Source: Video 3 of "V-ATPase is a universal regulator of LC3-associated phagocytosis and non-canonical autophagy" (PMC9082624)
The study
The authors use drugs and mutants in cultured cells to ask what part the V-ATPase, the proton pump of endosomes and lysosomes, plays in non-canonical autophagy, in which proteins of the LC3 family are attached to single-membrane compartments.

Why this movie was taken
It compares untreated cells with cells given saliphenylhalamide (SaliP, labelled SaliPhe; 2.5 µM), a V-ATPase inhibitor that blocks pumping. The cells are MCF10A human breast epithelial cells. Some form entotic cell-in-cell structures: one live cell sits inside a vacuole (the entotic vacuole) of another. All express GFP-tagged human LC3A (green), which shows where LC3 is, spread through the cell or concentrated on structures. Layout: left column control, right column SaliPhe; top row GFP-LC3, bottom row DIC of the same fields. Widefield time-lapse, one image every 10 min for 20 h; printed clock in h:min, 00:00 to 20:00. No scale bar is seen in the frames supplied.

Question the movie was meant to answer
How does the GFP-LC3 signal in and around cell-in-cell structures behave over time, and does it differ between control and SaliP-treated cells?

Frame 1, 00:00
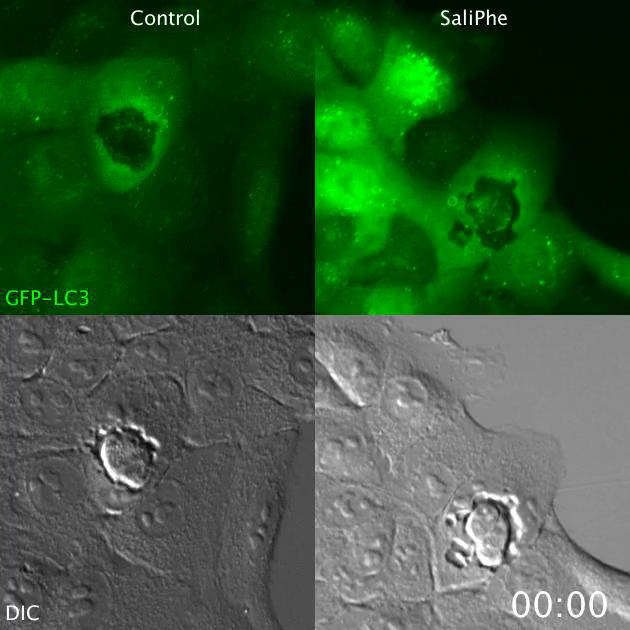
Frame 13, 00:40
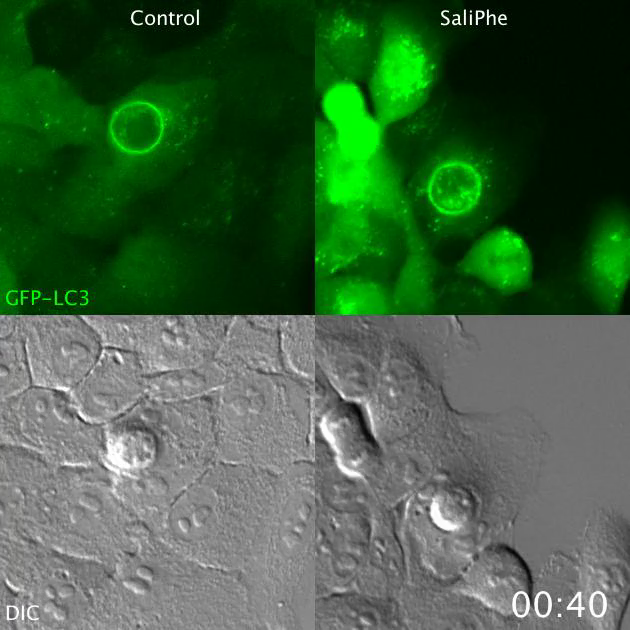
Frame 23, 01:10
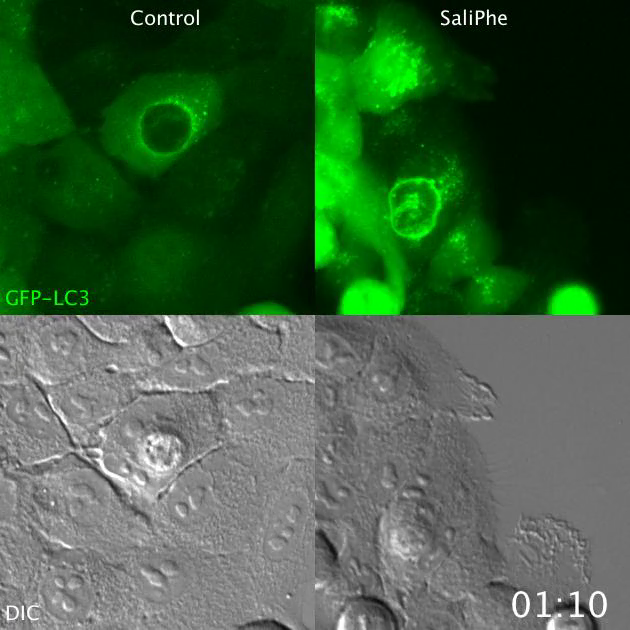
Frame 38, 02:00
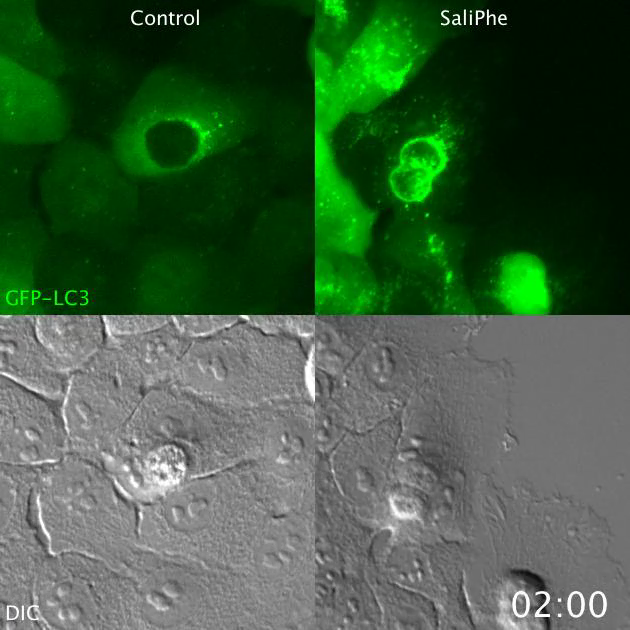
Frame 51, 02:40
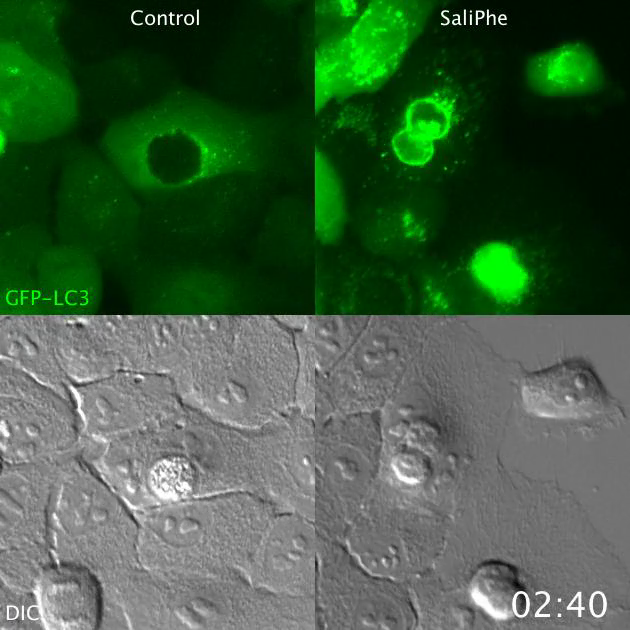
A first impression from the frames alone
Vacuoles smooth and lose fluid just before or as LC3 coats them. At 00:00 both vacuoles are lobed, with fluid around the inner cell and no continuous rim. By 00:20 they are rounded, and by 00:30 both carry an even LC3 rim. The control outline shrinks by about a third in the step in which its rim appears. The same order occurs with the pump inhibitor present. The physical change in the compartment (osmotic or ionic shift, inner-cell death, membrane removal) may therefore be tied to the trigger for conjugation rather than follow from it. That is inference; 10-min sampling gives order for the smoothing only, not cause.

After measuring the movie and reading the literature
Engulfed cells round up before LC3 coating
In both filmed cell-in-cell pairs (2 of 2) the main ragged vacuole around the swallowed cell became rounder about 10-20 minutes before the host's LC3 coat was clear, but loss of fluid before the coat is not shown as a rule, and what causes the coat was not tested.

What caused the LC3 coat could not be tested: these data have no inner-cell viability marker, host membrane marker, volume or fast sampling, and the movie holds two selected vacuoles.

An entotic vacuole is a host compartment holding a whole live cell; around that cell's death the host attaches LC3 to its wall. The reader saw both walls go from lobed to round before LC3 appeared, and proposed that a physical change such as fluid loss is tied to the trigger.

The rounding comes before a clear rim in 2 of 2 vacuoles. In control, solidity rises from 0.926 to 0.973 by 00:20 while the rim is at background; at 00:30 it covers 96% of the outline. In SaliP the main body is round by 00:10 and a weak rim is measurable at 00:20, earlier than reported; a side lobe and small knobs linger, so complete smoothing first is not shown there.

Fluid loss before the coat is not a rule. The control vacuole keeps its area while it rounds, then drops by about a third in the same 10-min step as its rim, by two outline methods. SaliP speaks partly for the reader: its area falls (2915, 2462, 1975 px) before or with the weak rim. In Fig. S1a, judged by eye, LC3 arrives with a wide fluid space that is lost later. In 2 of 2 phagosomes most shrinkage follows LC3 onset (15.25 to 12.25 px and 19.5 to 14.5 px radius), after a slight fall before it. Phagosomes around particles are only a partial comparison.

My reading is that lobes are moulded by a blebbing inner cell and fade as it rounds up near death (DIC). This is inference. It fits the paper's statement that LC3 comes just before killing. A result against it is that PMC7822940, the nearest paper I opened, scores death partly by arrest of movement and finds LC3 before death in 53.3% of 30 structures, so full arrest often comes after LC3. Lysosome fusion may also contribute: LAMP1 arrives about 10 min before LC3 (Fig. S1c). Osmotic triggers are known for drug-induced conjugation.

The source prints the shape change in Fig. 5i without comment. What is left as new is small: the measured order of rounding and rim in two vacuoles, one with the pump inhibited. Two key earlier papers could not be opened.

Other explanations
1. Osmotic or ionic shift drives both shape change and conjugation. For: osmotic imbalance is a known trigger (PMC5813257); SaliP area falls before or with its rim. Against: the known trigger there is osmotic vacuolation, not fluid loss; no area loss before the control rim; Fig. S1a has more fluid space at 8-16 min than at 0 by eye. About 0.2 for any tension, swelling or ionic version; about 0.07 for fluid loss as trigger.
2. Lysosome fusion adds membrane and content, smooths the wall and brings V-ATPase. For: LAMP1 arrives about 10 min before LC3 on 23 entotic vacuoles (Fig. S1c), a similar interval. Against: no LAMP1 in this movie. About 0.3 as a contributor; can act with the main reading.
3. Focus or tilt change exaggerates the control area step. For: single plane, DIC look changes. Against: area stays 1835-2098 px from 00:50 to 02:00. About 0.15 as the main cause of that step; it does not explain the smoothing at 00:10-00:20.
4. Selection: two clips chosen to start just before LC3; chance association cannot be excluded with n=2. The rivals are not mutually exclusive, so the figures need not add to one.

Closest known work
Nearest, opened: PMC7822940. Same: MCF10A GFP-LC3 entosis at 10-min intervals, LC3 tied to inner-cell death (before entotic death in 53.3% of n=30; 40% recruit after death; two cases without death), signal suggested to come from the inner cell, osmotic change cited as an inducer. Differs: no outline or area of the vacuole in the passages read. Left as new: only the measured order of main-vacuole rounding and rim in two vacuoles, one of them with the pump inhibited.
PMC9082624, source, opened: LAMP1 before LC3; shape not discussed.
PMC5813257, opened: osmotic imbalance or vacuolation with LC3 on single membranes; drug or VacA, not entotic rounding.
PMC11361636, opened: review; no shape link in passages read.
PMC9203271, abstract only: osmotic shrinkage of macropinosomes precedes sorting; no LC3 in the abstract.
Could not be opened: Florey 2011 PMC3223412, Florey 2015 PMC4502810, PMC9604613. Prior description there is not excluded.

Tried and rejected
Repeated or spliced frames: only the normal 3-4x hold per time point. Saturation: none inside outlines. Edge bias from a bright rim: ridge outline still gives a 35% control drop. Automatic tracking lost the control vacuole at frames 13 and 17 and was replaced by hand-set centres. Failed outlines not used: SaliP from frame 10 and control frames 104 and 154 in a check. A late dark round object beside the SaliP pair, considered as an LC3-free vacuole, looks like a nucleus in the supplied DIC stills; not used. Fluid loss as a general forerunner of LC3: not supported by control, Fig. S1a or V1/V2, though SaliP alone is compatible with it. No further tool calls were available for more tests.

